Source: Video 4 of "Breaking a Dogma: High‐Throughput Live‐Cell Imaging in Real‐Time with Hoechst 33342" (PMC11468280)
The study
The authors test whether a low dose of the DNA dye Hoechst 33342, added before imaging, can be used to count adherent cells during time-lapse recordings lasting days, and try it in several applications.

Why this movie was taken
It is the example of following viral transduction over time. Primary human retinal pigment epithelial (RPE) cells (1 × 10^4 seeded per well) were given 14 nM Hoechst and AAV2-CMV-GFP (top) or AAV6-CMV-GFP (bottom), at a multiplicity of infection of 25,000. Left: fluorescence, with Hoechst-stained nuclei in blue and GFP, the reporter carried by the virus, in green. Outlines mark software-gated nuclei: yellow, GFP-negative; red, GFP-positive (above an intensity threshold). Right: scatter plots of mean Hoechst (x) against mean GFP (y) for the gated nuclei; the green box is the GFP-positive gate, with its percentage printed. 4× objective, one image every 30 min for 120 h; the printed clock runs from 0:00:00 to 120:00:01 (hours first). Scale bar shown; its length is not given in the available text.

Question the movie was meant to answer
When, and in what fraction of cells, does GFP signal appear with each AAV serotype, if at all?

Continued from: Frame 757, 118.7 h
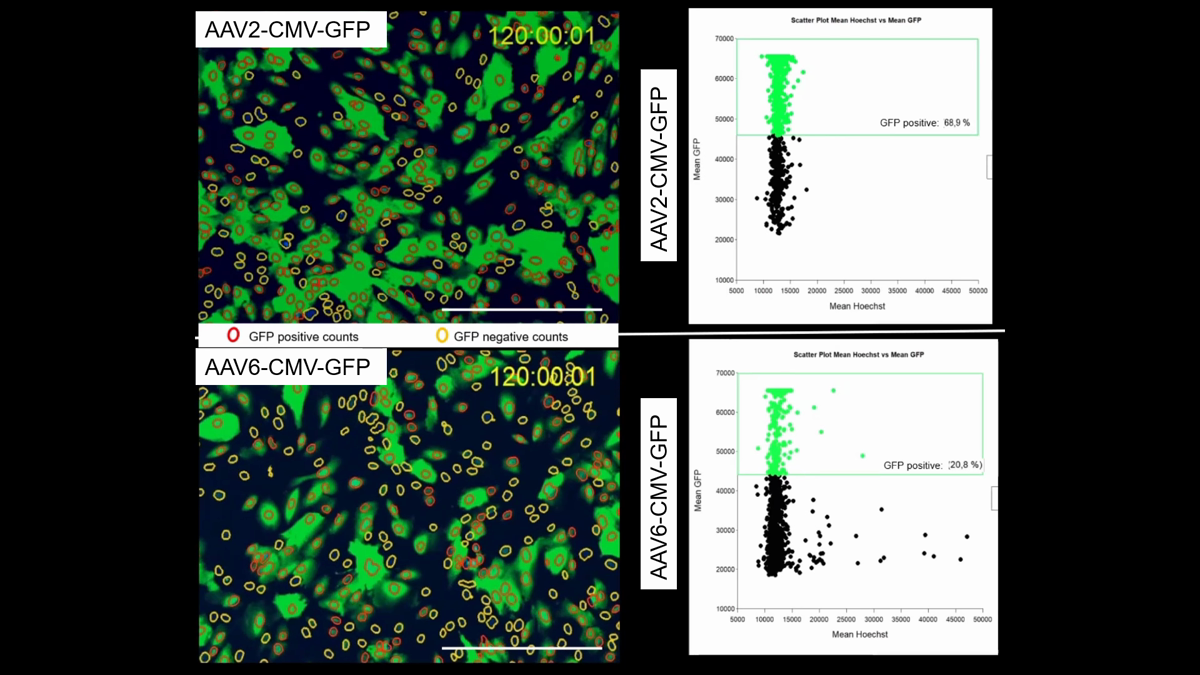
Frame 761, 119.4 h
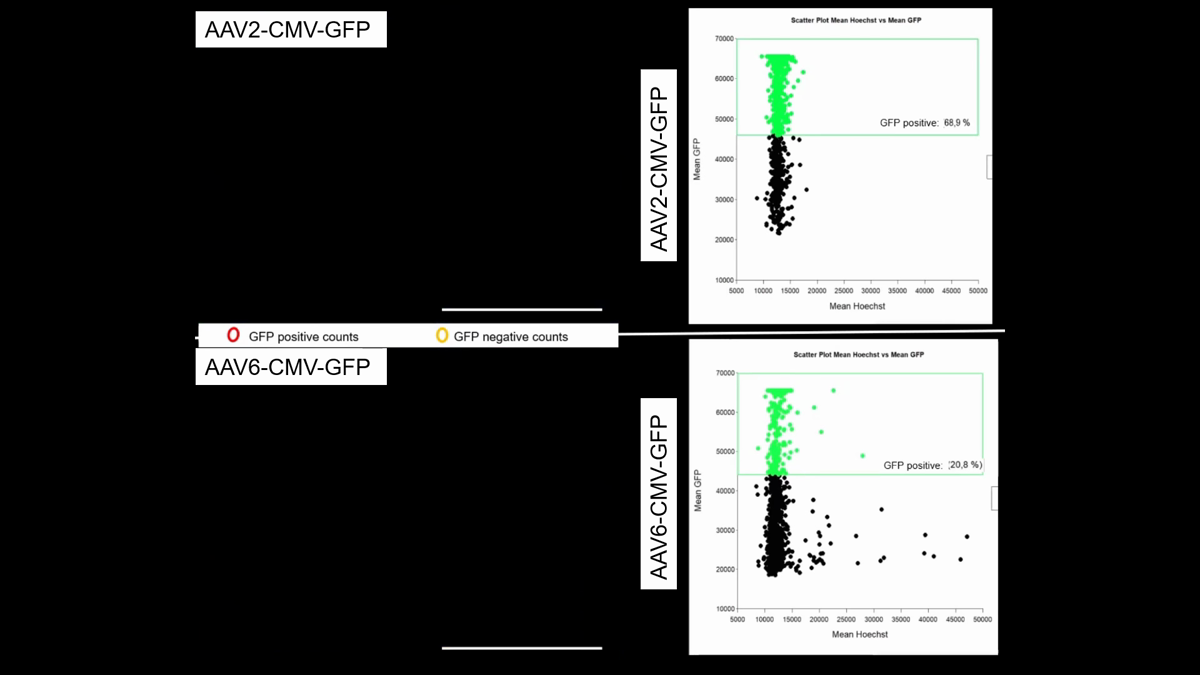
The RPE cells show no further change: the recording has ended at 120 h by the printed clock. The fields go blank while the plots stay, so the disappearance of GFP and nuclei is not cell death or loss of expression.

Taken together, transgene expression became detectable by about 11 h and crossed the gate from about 11.5–15 h with both serotypes. Onset was therefore similar, and the plots differ in how many cells reached strong expression: AAV2 plateaued near 67–69%, while AAV6 peaked near 24% and ended at 20.8%. The displayed fields show a smaller gap. Both had about 6% positives at 27.5 h and 45–49% at 48 h; AAV2 then climbed to 73–75% and AAV6 to 55–60% before falling to 45–51%. More cells probably receive transcribable genomes from AAV2, but how many more depends on which population is counted. GFP cannot show whether binding, trafficking, uncoating or second-strand synthesis limits AAV6. The late AAV6 decline came with a clear rise in negative nuclei and a smaller fall in positive ones, yet division, dilution, selective death and silencing cannot be separated without lineage tracking.

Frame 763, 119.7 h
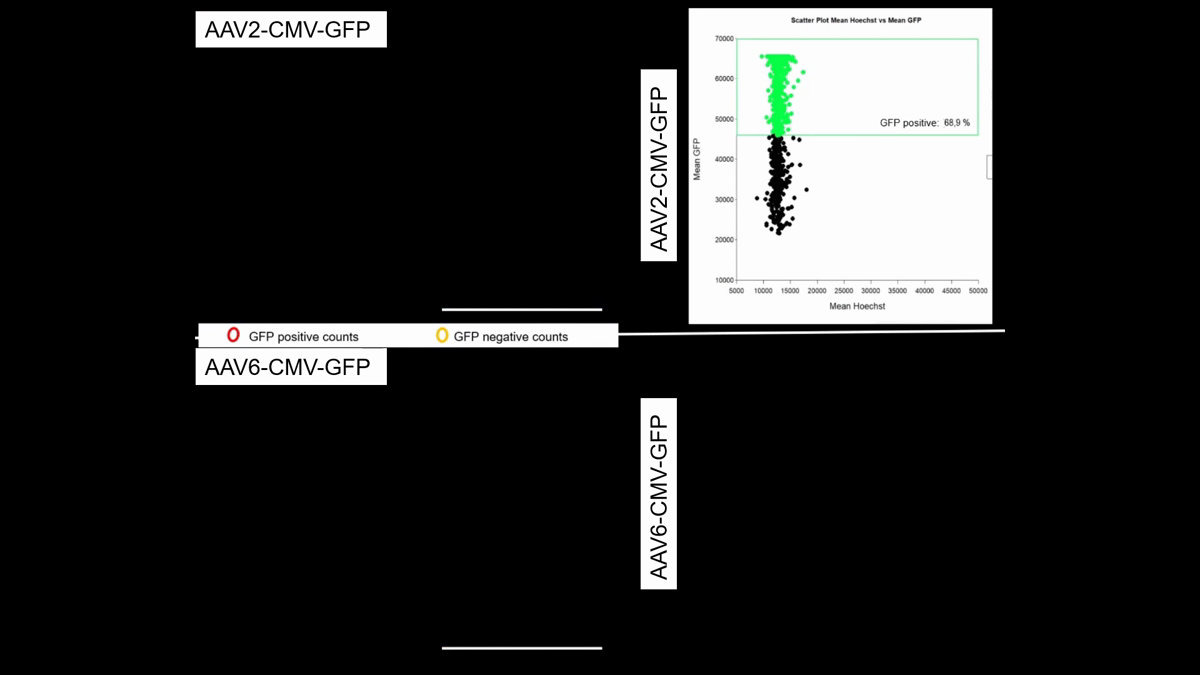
The RPE cells provide no new evidence here: the recording is over, the cell fields stay blank, and now the AAV6 plot disappears too while the AAV2 plot stays at 68.9%. The embedded clips are simply ending at different times, so the missing AAV6 points do not mean that these cells died, detached or lost GFP.

The biological reading therefore rests on the last images of living cells. In the plots, AAV6-treated cells were then about 21% GFP-positive, with most of the population still below the gate, and AAV2-treated cells were about threefold higher. In the displayed fields the figures were 45–51% and about 71%. Whether AAV6's late decline would have continued, through division of untransduced cells, dilution of genomes and GFP, selective death or silencing, remains open.

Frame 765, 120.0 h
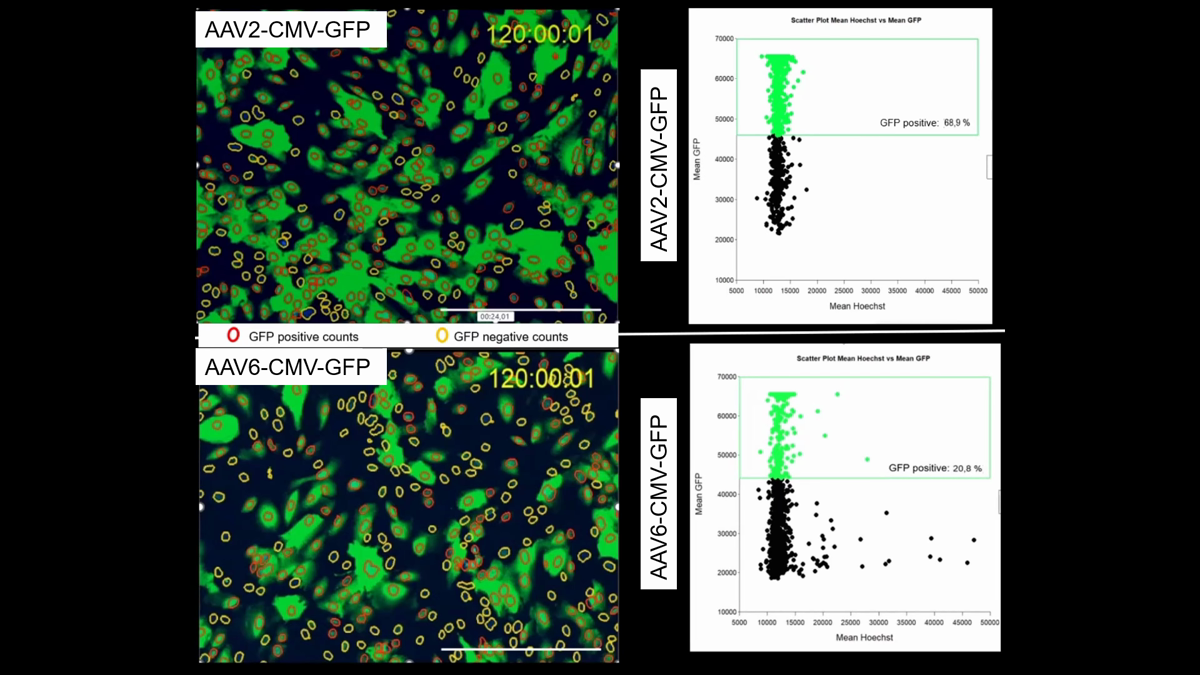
The RPE cells show no new change: the final 120 h images and both plots have returned, confirming that the blank fields were a playback gap and not cell loss. Many cells in both displayed fields, about 71% of nuclei with AAV2 and roughly half with AAV6, still hold GFP, often throughout broad or spindle-shaped bodies, so strong expression is compatible with continued attachment and spreading after five days.

The AAV6 plot stands at 20.8%, with its low-GFP population still dense but continuous up to the gate. "Negative" therefore includes weak expressers as well as cells with no detectable GFP. AAV2's 68.9% is the last step of its own series and matches its field.

Most AAV6 nuclei fall in one narrow Hoechst band, with a small, mostly GFP-low group near 20,000 and a sparse tail beyond. Mean Hoechst reports dye concentration, not total DNA, so that group could be compacted, dividing or overlapping nuclei and cannot show that untransduced cells are proliferating. Nuclear counts are better evidence of growth: the displayed AAV6 field goes from 177 to about 240 nuclei over the recording and AAV2 from 193 to about 262, though migration into the field could contribute.

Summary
Primary RPE cells must bind and internalise AAV, traffic and uncoat it, and convert its genome to a transcribable form before CMV drives GFP. GFP therefore reports the end of this chain, which from other work takes many hours. Here no cell was positive at 0 h. A few nuclei rose above baseline by 11 h, and gated positives appeared from 11.5 h (AAV6 plot) to 15 h (AAV2 plot). Cells then converted asynchronously. In the displayed fields, both serotypes had about 6% positives at 27.5 h and 45–49% at 48 h; AAV2 then rose to 73–75%, and AAV6 to 55–60% before falling to 45–51%. In the plots of roughly 1,000 nuclei, AAV2 plateaued near 67–69%, while AAV6 peaked near 24% around 75 h and slipped to 20.8%. Slowing probably reflects a remaining pool with few active genomes, plus dilution or division. Displayed nuclei increased about 1.35-fold in both cultures. GFP-filled cells kept extending and retracting processes for days, so strong expression did not visibly stop movement. Nuclei at the detector ceiling hide any later gains or losses.

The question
GFP appears with both serotypes, at similar onset. By the plots the final fractions are about 69% of nuclei with AAV2 and 20.8% with AAV6. AAV2 leads late in both measures, but its margin is uncertain: the plots say threefold, the displayed fields about 1.5-fold. The AAV2 plot and field agree to within a few points at the end, but the AAV6 field is more than twice as positive as its plot, so that field is unrepresentative or gated differently. Times taken from the plots are also approximate. By counts of distinct updates, the AAV6 plot runs up to 3 h ahead of the printed clock; the AAV2 plot starts late, then leads by at least 4–5 h from 36 h and stops at 112 h, so its 68.9% belongs to about 116.5–120 h. The gate misses early and weak expressers and nuclei that share outlines, and its height differs slightly between serotypes. Replicates are not shown, and the reason for the difference is not visible.

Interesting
1. AAV6's positive fraction falls late in both measures: about 3 points in the plot after 85 h, and from about 57% to 45–51% in the field, where negatives rise from about 95 to 125 nuclei and positives fall from about 127 to 115. AAV2 changes little. Untransduced cells may divide more, or non-replicating genomes and GFP may be diluted; migration, death or silencing are alternatives. Confidence: high that the fall is real in these data, low on its cause. Test: lineage tracking, absolute counts, a proliferation block and vector-genome qPCR.

2. Median nuclear Hoechst falls from about 23,000–24,000 to 14,700 by the 48 h mark and 12,500 by the end, and its spread narrows, including in GFP-negative cells. A 1.35-fold rise in nuclei could dilute a fixed dye pool only to about three quarters, so division alone is insufficient. The background dims too, as it does in the paper's virus-free tenon-cell recording, where nuclear Hoechst first rises and then falls only modestly. Flattening, efflux or bleaching could contribute. Confidence: high for the fall, low for the cause. Test: virus-free RPE wells, varied light exposure, integrated intensity with nuclear area, and efflux inhibitors.

3. One AAV6 expresser keeps two paired nuclei through repeated shape changes, traceable back to a notched nuclear outline by about 48 h, probably as a binucleate RPE cell. Multinucleate RPE cells are known in humans (PMC9103592). Per-nucleus counting would then distort per-cell fractions. Confidence: moderate; apposed cells remain possible. Test: membrane or junction staining at high magnification.

